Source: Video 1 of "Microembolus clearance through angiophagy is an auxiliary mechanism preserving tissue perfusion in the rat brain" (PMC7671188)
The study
The authors examine how endothelial cells deal with particles the size of small emboli, using cultured human endothelial cells and a rat model in which particles are injected into a carotid artery. The particles are inert polystyrene microspheres or fibrin clots.

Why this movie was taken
To follow the actin cytoskeleton in living cells after particles are added. The cells are human umbilical vein endothelial cells (HUVECs), grown to confluence on fibronectin-coated glass and imaged without flow at 37 °C. They express LifeAct-mTurquoise, which labels F-actin. Left panel: LifeAct in green with particles in white; the caption says a 15 µm microsphere comes in from the left and a fibrin clot from the right. Right panel: LifeAct alone, in grey. Images are in xy, 60x objective, one every 2 min. The printed clocks run from 27 to 421 min (left) and 25 to 419 min (right); their zero point is not stated. No scale bar is visible in the frames supplied. A red arrow is added by the authors.

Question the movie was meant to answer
Does the actin cytoskeleton of endothelial cells change near an added microsphere, and if so how, where and when?

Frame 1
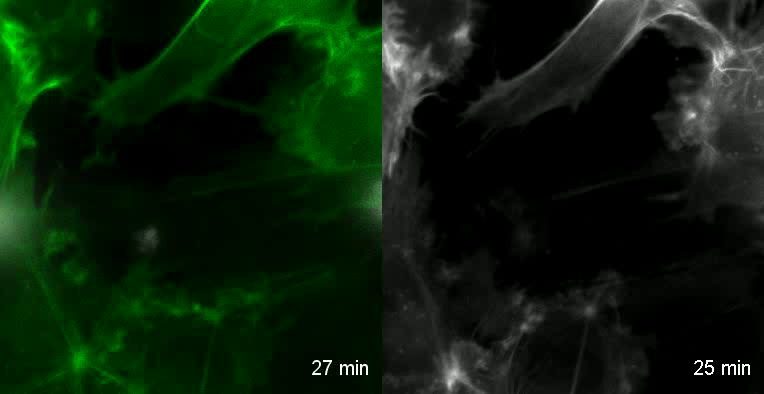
Endothelial cells line vessels as a thin sheet, and their actin gives that sheet its shape and mechanics. Stress fibres anchored at adhesions carry tension, cortical bundles support the cell edges and junctions, and branched actin pushes out ruffles and lamellipodia. In other work, Rho-family GTPases switch cells between these arrays. Here confluent HUVECs meet an inert microsphere and a fibrin clot. The test is whether contact alone makes them rebuild actin locally, for instance as protrusions that climb or enclose the particle, without blood flow or leukocytes.

For now the cells show a varied actin organisation with no structure fitted to a particle. One strongly labelled cell extends a tapering arm with bundled edges and fine spikes at its tip, which could be filopodia or retraction fibres. Neighbours carry ruffle-like patches, and one has a star-shaped focus with radiating fibres. The dark centre is probably not bare glass: faint, long fibres cross it, suggesting a cell that expresses little LifeAct. The microsphere and clot appear only as blurred signal at opposite margins of the field, and a smaller, fainter particle, perhaps a clot fragment, lies over the pale cell. LifeAct shows no ring or cup around any of them; a response above this plane could be missed.

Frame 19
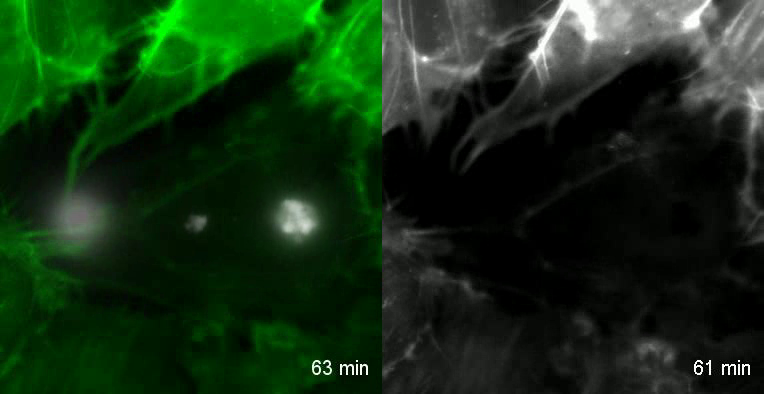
The endothelial cells appear to be carrying the particles, because without flow the microsphere and clot have moved toward each other. Opposite directions rule out simple stage drift. The clot creeps inward steadily, whereas the sphere stays near the margin until about 49 min, advances quickly by 57 min, then slips back slightly. As the sphere moves, the long cables in the cell beside it bow into an arch and withdraw, so contraction or edge retraction may release or displace it. The strongly labelled cell now sends paired, actin-rich processes toward the sphere, and another neighbour projects straight fibres beneath it; whether they grip it is unclear.

The clot now leaves its mark in the weakly labelled cell: from about 47 min a LifeAct-poor footprint lies exactly beneath it and travels with it. The cell's actin is probably pushed aside because the clot indents the cell or already sits in it, so this cell is its likely carrier. In other cells, rearward cortical actin flow drags attached beads inward, which would fit, but rolling or convection remain possible. LifeAct shows no bright rim at the clot and no cup at the blurred sphere. The small central particle shifts inward until about 50 min and then nearly stops.

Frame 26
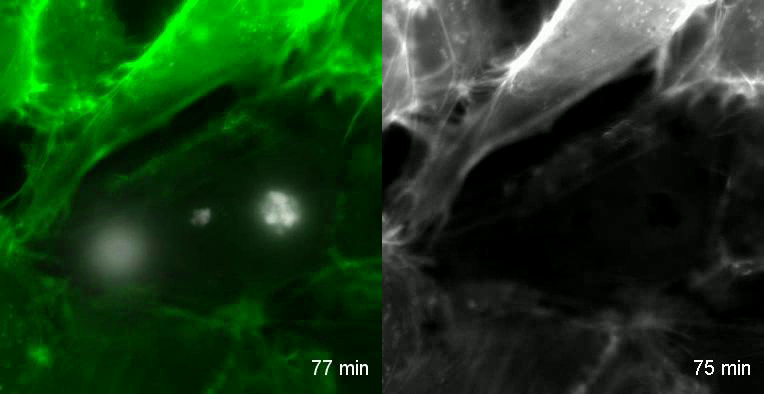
The strongly labelled cell closes a space with its neighbour rather than wrapping the sphere. Its processes merge into one spike that passes beside the sphere, nears the neighbour by about 67 min and seems to meet it by 71. The bridge then broadens into a sheet with lengthwise fibres and a smooth, concave edge. Branched actin probably widened it, and contractile bundles may now tension that edge. This weakens my earlier suggestion that the processes were reaching for the sphere.

The sphere shifts fastest between 69 and 71 min, as the bridge forms and the neighbour's straight fibres withdraw. The advancing cell may nudge it, or the pale cell carry it. It remains blurred, without an actin cup.

The clot keeps creeping inward, and the LifeAct-poor footprint beneath it repeats its lobed outline. A matching outline means the clot itself excludes the pale cell's labelled actin, either by denting the cell or by lying inside it; blocked light is a weaker alternative. In the study's companion clot movie, the authors read such an imprint as a clot already taken up. A smaller footprint now appears beneath the small particle too. Neither has a bright actin rim.

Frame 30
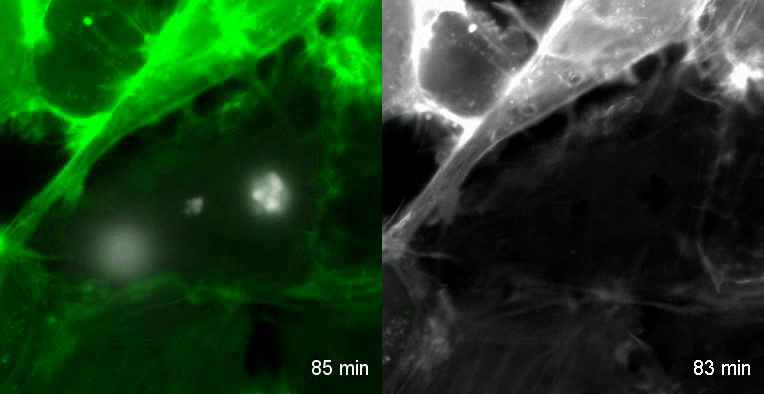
The cells are sealing gaps and shifting tension, while a first, very faint actin ring may be forming beneath the microsphere. The slit beside the strongly labelled cell narrows steadily, and by 85 min fine strands divide what is left into small holes, probably as protrusions from both cells meet and start a junction. Meanwhile its bridge collapses from a sheet into a narrow, straight cable with a spiky fringe, which suggests contractile bundling and supports the tension I proposed. The neighbour behind it develops a bright, rounded cortical rim and blebs by 81 to 83 min, probably from contraction, and the bare space beside them widens. A separate gap opens among the lower cells at 79 min, so remodelling also occurs away from particles.

The clot and the small particle move together toward the closing slit, while the sphere barely shifts. That fits transport by the pale cell, and the footprint under the clot turns as the clot turns. From about 79 to 83 min a small LifeAct ring, much narrower than the sphere's blurred image, lies under the sphere's centre in the pale cell. It could mark the contact where the sphere presses on the cell, but it is dim and the sphere is not moving, so the link rests on position alone.

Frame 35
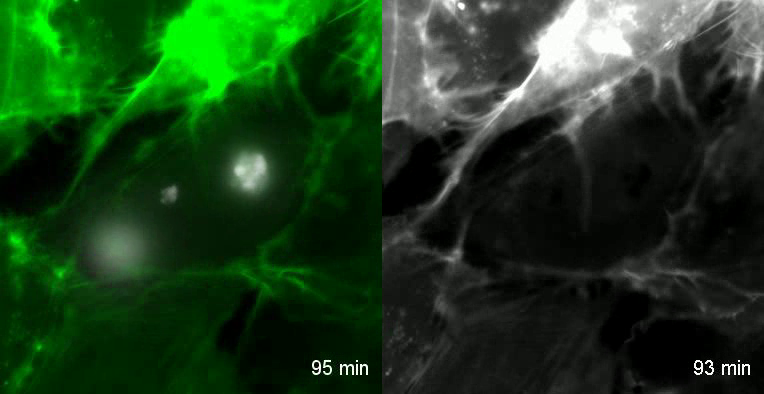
The strongly labelled cell is shifting its actin from the bridge to its body and a new side. The bridge thins steadily, and by 95 min its end is faint and no longer visibly reaches the neighbour, while LifeAct concentrates in the body and a bright lobe facing the particles. Tail release under contraction is likely, though cell thickening would also brighten the body. A spur emerges from that side at 91 min, extends as a thin process between the small particle and clot by 93, then largely withdraws or fades by 95. It could be exploratory; contact with either particle is not evident.

The pale cell's outline becomes rounder as its clot-side border bends inward, probably through contraction or neighbour encroachment. The slit partly reopens beside the bridge, so my sealing interpretation was premature there.

The clot and small particle keep drifting together, their rimless footprints moving with them, while the sphere barely moves. The faint ring under the sphere's centre persists to about 89 min and then fills in to a small LifeAct spot by 91 to 93. A brief actin-rich contact would look like this, but the signal is too weak to decide.

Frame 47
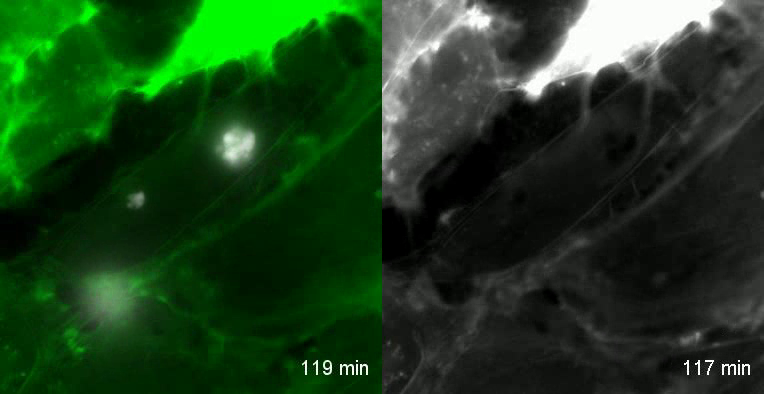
The strongly labelled cell completes its tail release: its bridge shrinks to faint strands by 97 to 99 min, probably retraction fibres, and is gone by about 103. Its tip then sends short forked spikes to the cell behind it and seems to make contact there.

The pale cell, rounded at 95 min, stretches into a narrow diagonal form with long straight fibres along both flanks, suggesting tension along that axis. Its lower neighbour spreads in parallel, and the large gap among the lower cells closes by about 109 min. The border beneath the sphere instead opens: small holes appear there at about 109 min, widen by 111 to 113, and are largely filled by 115 to 117. The bare strip on the opposite side persists.

The clot and small particle now separate along the stretching axis, their LifeAct-poor footprints following them. This supports attachment to, or residence in, the pale cell over free rolling. The sphere shifts to the cell's end, over the border that opened; junction strain and the sphere's load are both possible causes. By 117 min a process from the strongly labelled cell flanks the clot, but a similar one lies nearby, so targeting is unproven. No particle has a clear actin rim.

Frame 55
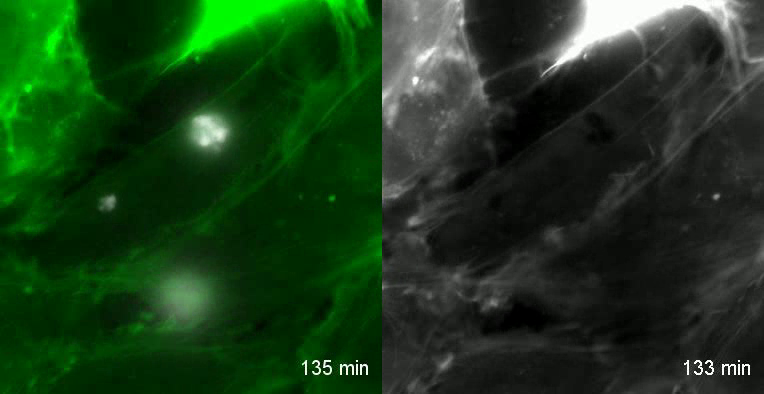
The lower cells again lose contact beneath the microsphere, this time more widely than in the row of small holes there at 109 to 113 min. A slit opens beside the sphere at about 125 to 127 min, widens beneath it and rounds out by 131 to 133, as if tension pulled the junction apart. By 135 it is partly refilled, with ragged, ruffle-like patches suggesting protrusive resealing. The sphere meanwhile moves beyond most of the gap, travelling fastest after 133, while the gap stays put, so it is not the sphere's shadow. Junction opening may release or shift the sphere, or the sphere may disturb the junction; gaps here also form without particles. As the slit opens, a small, faint LifeAct ring lies under the sphere's centre at the slit's edge, but it is gone by 129.

The strongly labelled cell withdraws its processes, including the one flanking the clot, and its forked contacts thin or detach, favouring exploration over capture. The neighbour behind it and the pale cell narrow the bare strip, closing its lower end.

The clot and small particle drift together, opposite to the sphere, with their LifeAct-poor footprints following. This supports transport by the pale cell.

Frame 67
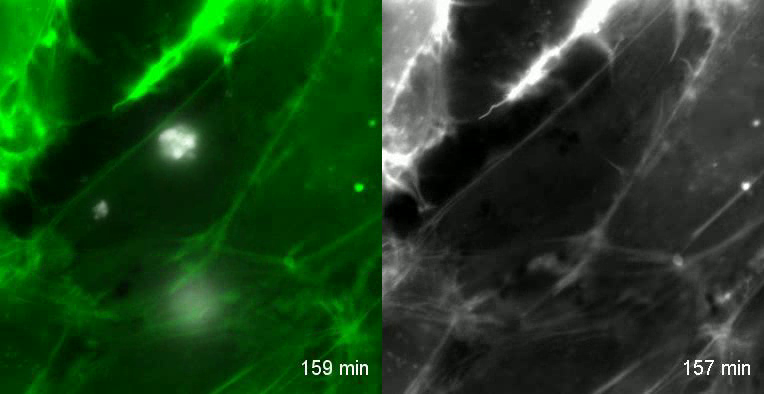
The lower cells reseal the gap and then pull their borders into a taut network, with the microsphere lying over the remodelling site. By 139 min the gap is filled; finger-like bundles and a broader LifeAct patch then spread beneath the sphere, peaking near 147, which suggests protrusive overlap. By 151 to 155 these fibres converge at a corner beside the sphere, while the pale cell's border straightens into a cable ending there. Slits open briefly between the fingers and largely close by 157, so contraction probably strains the junction. The sphere shifts back and forth, then jumps toward this corner between 147 and 151. A particle effect is possible, but a similar node forms away from any particle, and no ring encloses the sphere.

The bare strip reopens: the strongly labelled cell thins to a spike and its neighbour retracts, leaving a slender tether, so its earlier narrowing was temporary.

The clot now drifts toward the nearly stalled small particle, so the pale cell does not carry them as a rigid unit.

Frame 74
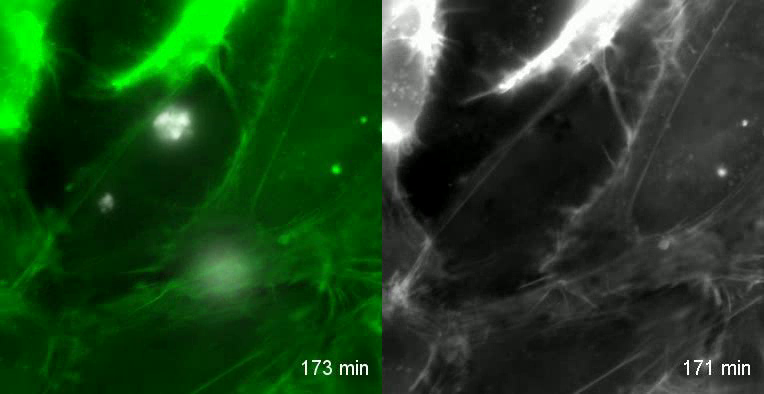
The lower-side cells switch from pulling to spreading. The taut cables and their corner beside the microsphere loosen by about 165 min, and the straight border facing the pale cell becomes a ragged, spiky edge. It then advances as a sheet across the pale cell's flank, probably driven by branched actin with filopodial bundles; whether it overlaps or displaces the pale cell is unclear. The microsphere drifts with this spreading sheet, mostly after 163 min. Carriage is plausible, but the protrusive edge extends far beyond the sphere and no ring encloses it.

The strongly labelled cell thickens and by 169 min sends forked fibres to this edge, which resolve into one bundle by 171, probably a new adhesive contact. Its tether to the neighbour behind is lost as that neighbour retracts and brightens, consistent with contraction. The pale cell extends a faint lamella past its flank fibre into the bare strip.

The clot creeps toward the strongly labelled cell while the small particle barely moves. LifeAct-poor spots still follow the clot, without an actin rim.

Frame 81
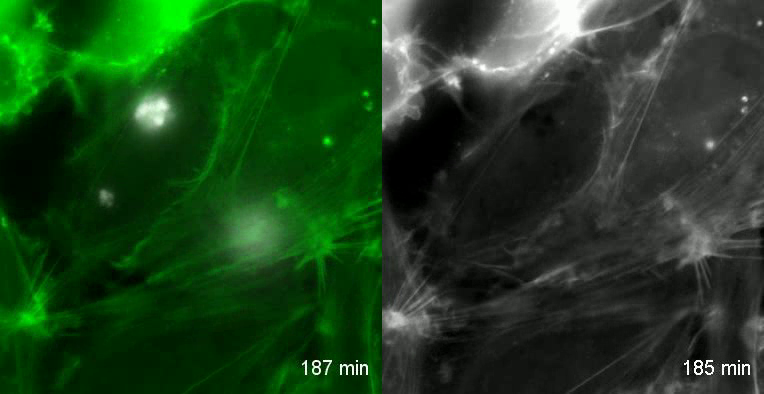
The strongly labelled cell reconnects with the blebbing neighbour behind it. Its tip sends out a curved process by 179 min, which becomes a straight cable to that neighbour by 183. The body then spreads into a broader, less intense sheet bordered by a thin, beaded actin edge, consistent with flattening and a tensioned border. Meanwhile its forked link to the lower-side cells slackens and is lost by about 183, so the contact I inferred was short-lived.

The lower-side cells return to tension. Their ragged edge smooths into a curve backed by straight fibres, and star-shaped foci strengthen at two corners, probably where stress fibres converge on adhesions or junctions. One focus lies beside the microsphere, but the other forms far from any particle. The sphere advances toward its focus until 179, slips back, then advances again, so carriage by contracting cells remains plausible.

The clot creeps toward the bare strip, its LifeAct-poor spots still following. Neither particle gains an actin ring.

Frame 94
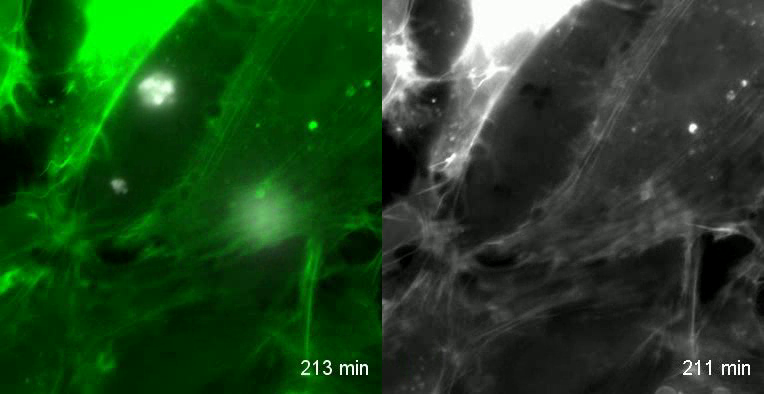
The cells around the bare strip compete to close it: the blebbing neighbour spreads fast but cannot hold, whereas the strongly labelled cell advances along the pale cell's flank. From 191 min the neighbour throws out a thin sheet that spans the strip by about 193, tears away from the pale cell at 195 to 197, and by 199 has shrunk to a spiky, fibre-rich focus, probably because branched-actin protrusion outran adhesion and contraction took over. The whole excursion lasts under ten minutes. The strongly labelled cell instead extends a tongue with straight edge bundles and spikes at its tip, nearing the upward-spreading lower cells by 211.

The lower-side edge turns spiky, then reorganises into long fibres parallel to the pale cell. The star-shaped focus beside the microsphere dissolves by about 197, leaving a cable, and the sphere slips back as it goes, then advances again; this fits tension-dependent carriage. By 211 a gap flanks that cable.

The strongly labelled cell's edge passes beside the clot without enclosing it; the clot's LifeAct-poor spots still follow, rimless.

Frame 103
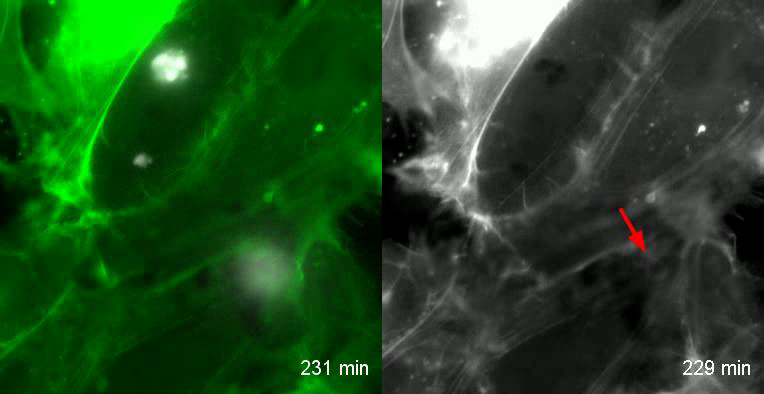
The lower-side cells now hold an actin structure centred on the microsphere. Between 219 and 223 min the sphere moves away from the pale cell while its neighbours' loose fibres gather into thick bundles. From about 221 a round LifeAct-poor spot lies under the sphere's centre, at the place the authors' arrow marks from 223. A thin, faint rim surrounds it at 223 to 225, and at 227 LifeAct in the spot falls to about a fifth of its surroundings. The rim is only about half as wide as the sphere's blurred image, so it probably marks where the sphere's lower surface presses into, or is cupped by, the cell; one plane cannot separate these. By 229 it is hard to tell from mottled cytoplasm. The gap beside the sphere widens, then is partly filled by a spiky sheet that arches beside it.

The strongly labelled cell anchors to the lower cells: a thin tether thickens into a cable at a bright node, then its body follows, probably pulled by contraction, while a ruffling sheet spreads into the bare strip. The slit at the pale cell's end closes and that end rounds up. The clot and small particle shift together away from it, mainly after 223, again favouring transport by that cell.

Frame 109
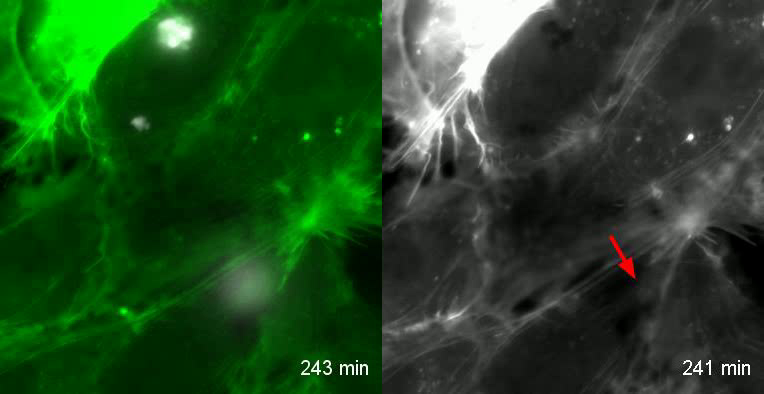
The strongly labelled cell loses its hold on the lower cells, so the anchorage I described was temporary. Its end first contracts onto the node, and a small ruffling sheet spreads there by 235 min. From about 237 the body pulls back, leaving branched strands that are probably retraction fibres held by remaining adhesions. The pale cell's rounded end withdraws alongside it, and the clot and small particle shift the same way by similar distances, mostly after 233, with the clot's LifeAct-poor spots following. This strengthens the case for transport by that cell.

The lower cells build tension again: ragged ruffles at their borders resolve into narrow lines and a long cable passing beside the microsphere. A star-shaped focus condenses at the edge of the gap beside it, while small slits open along the cable, probably under strain. The sphere only wavers. The rimmed spot beneath it is no longer distinct, although nearby fibres stay sharp, so the structure has either dispersed or shifted out of this plane as the cell changes thickness.

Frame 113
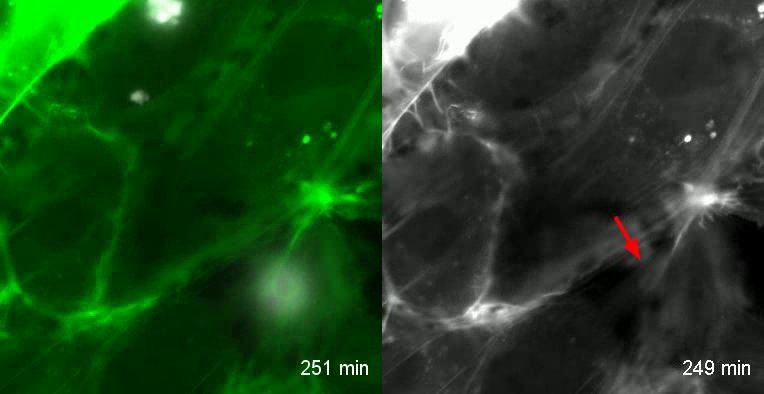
The strongly labelled cell finishes detaching and draws its edge taut. Its retraction fibres shorten and drop away, and by 249 min the bundles at its end have become one straight, contractile-looking cable. The lower cell fills the vacated space, closing the holes between those fibres, with a small ruffle at the contact. Its borders sharpen into continuous lines meeting at a bright corner, suggesting junctional actin under tension.

The clot and small particle move together alongside the retreating cell, faster until 247, while bright puncta in a neighbouring cell stay put. This rules out stage drift and again favours transport by the pale cell.

Near the microsphere, the star-shaped focus compacts and its ruffling fan collapses into short spikes, probably as protrusion gives way to contraction. A straight cable extends from it toward the sphere, which shifts toward the gap by 245, stalls, then moves on after 249. Slits along the border largely close. The cable could transmit pull near the sphere, but contact is unproven and no actin ring forms, including near the arrow.

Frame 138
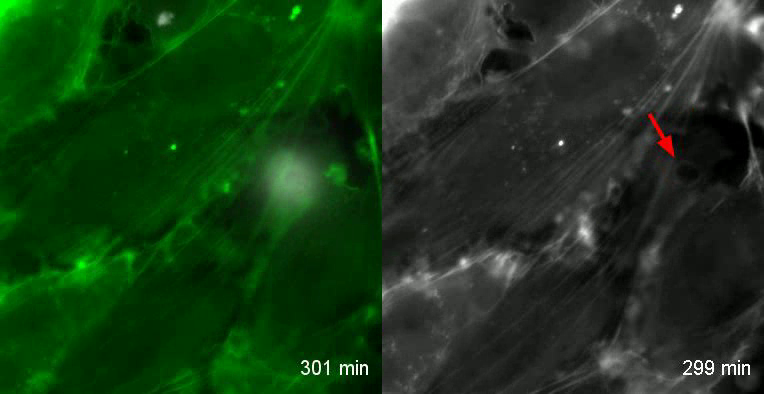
The cells redistribute tension, and the microsphere twice carries a rimmed, LifeAct-poor spot beneath its centre. The spot returns at about 251, is clear at 255 to 263, when a brighter rim surrounds it, and fades as fibres cross the site after about 269. The gap beside the sphere largely fills by about 265 min. The star-shaped focus then disperses, and by 291 fibres converge on a focus farther along the border, with a new gap widening next to them. The sphere drifts slowly until 285, then travels toward this gap by 293, about two widths of its own blurred image. Sudden border retraction or pulling by these fibres could explain that speed, but detachment and rolling remain possible.

At 293 to 299 the spot and rim lie under the sphere's new position, where the arrow again points. Because they reappear centred after such a move, a chance hole in a thin lamella is unlikely; a dent or cup produced where the sphere touches the cell fits better. A small ruffle-like patch stands nearby at 301.

Elsewhere, the strongly labelled cell largely leaves the field, a lower cell follows it, and the puncta-bearing cell shifts into the vacated space. The clot leaves view. Small holes open near the small particle, without a rim around it.

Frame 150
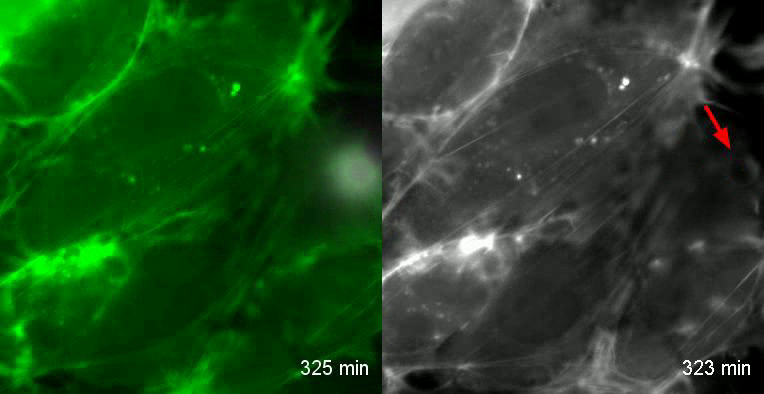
The microsphere keeps its actin rim while moving, which is the best evidence yet that the rim belongs to it. A ring with a paler middle lies under the sphere at 303 to 307 min and blurs at 309 to 313. The sphere hardly moves until 313, then shifts rapidly outward by 319 to 321 and along the gap by 325. From 315 a dark, rimmed spot stays under its centre throughout, even across the largest step at 317 to 319. The structure therefore re-forms within one two-minute interval or travels with the sphere. A dent or cup that follows the sphere fits this; in other work, brain endothelial cells build an actin crown around infected red cells they engulf (PMC2912387). One focal plane cannot show whether this cell encloses the sphere.

The puncta-bearing cell retracts the opposite way, fastest after 317. Its fibres converge on a bright star at its end, and spikes trail into the widened gap, suggesting contraction with retraction fibres. That cell therefore does not simply carry the sphere. A dim lower-side lamella spreads beneath the sphere and may do so instead.

Away from the sphere, the holes near the small particle close, a taut border cable forms, and a strong actin patch condenses between lower cells, so remodelling remains widespread.

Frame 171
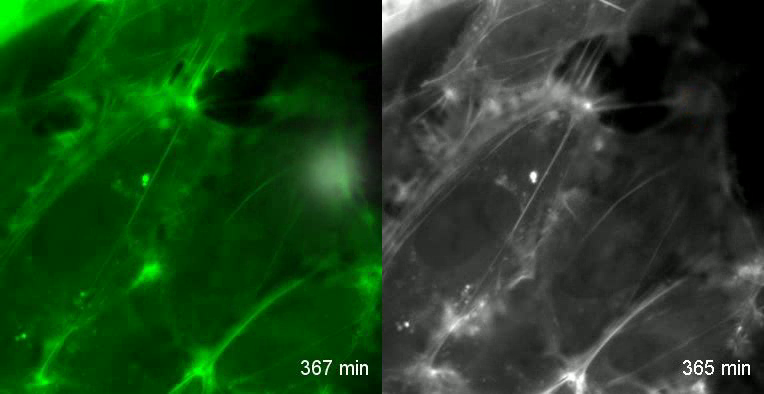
The actin rim at the microsphere comes and goes while the sphere stays on the same cell. A rim around a pale rather than dark middle sits under the barely moving sphere at about 327 to 333 min and softens into a haze by 341 to 347. At 349 to 351, just after the sphere steps inward, a sharply dark spot lies under its centre again, with a bright actin patch on its outer side; from 353 it is no longer distinct. Such changes fit a dent or cup that sinks and rises as the cell thickens and flattens, or one that is taken apart and rebuilt; completed engulfment is not shown. The dim lower-side cell meanwhile spreads under the sphere, with thin, arched fibres and a ruffled outer border, so it remains the likeliest carrier.

The puncta-bearing cell keeps retracting, most steadily until 357. Its spiky fan repeatedly spreads and compacts; by 357 long straight processes cross the gap, and by 365 a taut strand reaches the spreading lamella, probably a tether.

The strong actin patch between lower cells splits, and one part travels along the border before dispersing. A lower cell brightens and blebs near 357, then a thick bundle converges on a new star away from the sphere, again suggesting contraction independent of it.

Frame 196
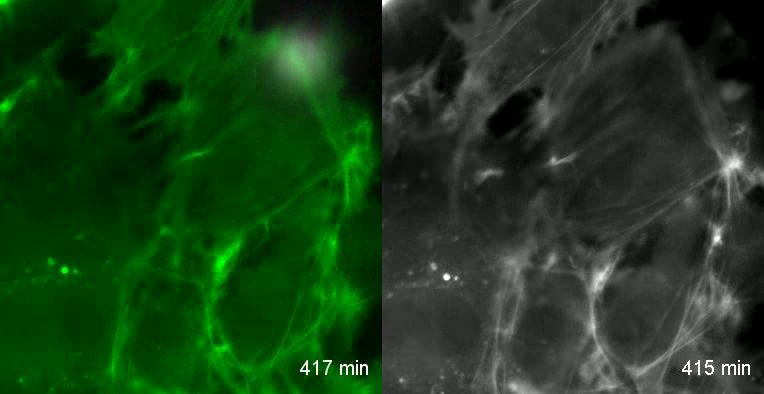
The dim lower-side cell builds its strongest actin around the microsphere, then draws its outer border into a taut, star-anchored edge as the sphere leaves. Two bright bars lie under the sphere at about 373 to 381 min. At 383 to 389 they join bright cross-walls in a box-like pocket with a darker middle, close to the sphere's centre, and an irregular bright mesh surrounds that centre at 391 to 395. Folds of the cell border caught under the sphere, or an actin-rich pocket around it, could both give this; the shape is less regular than the earlier round rim. The mesh gives way to a bright bundle by 399 to 401, which becomes a star with radiating fibres by 407 to 409.

The sphere shifts only modestly until 407. It then moves quickly away from the star between 407 and 409 and reaches the cell's far tip by 417, when a cable runs from the star toward it. Actomyosin tension may move the sphere with the stretching cell, though rolling remains possible. The puncta move much less, excluding simple stage drift.

Away from the sphere, an upper cell's lamella largely closes the gap by 373, then a gap reopens and narrows again by 415. The lower thick bundle splits, leaving cells outlined by curved border cables. Similar stars have formed without particles, so the sphere is not shown to trigger this one.

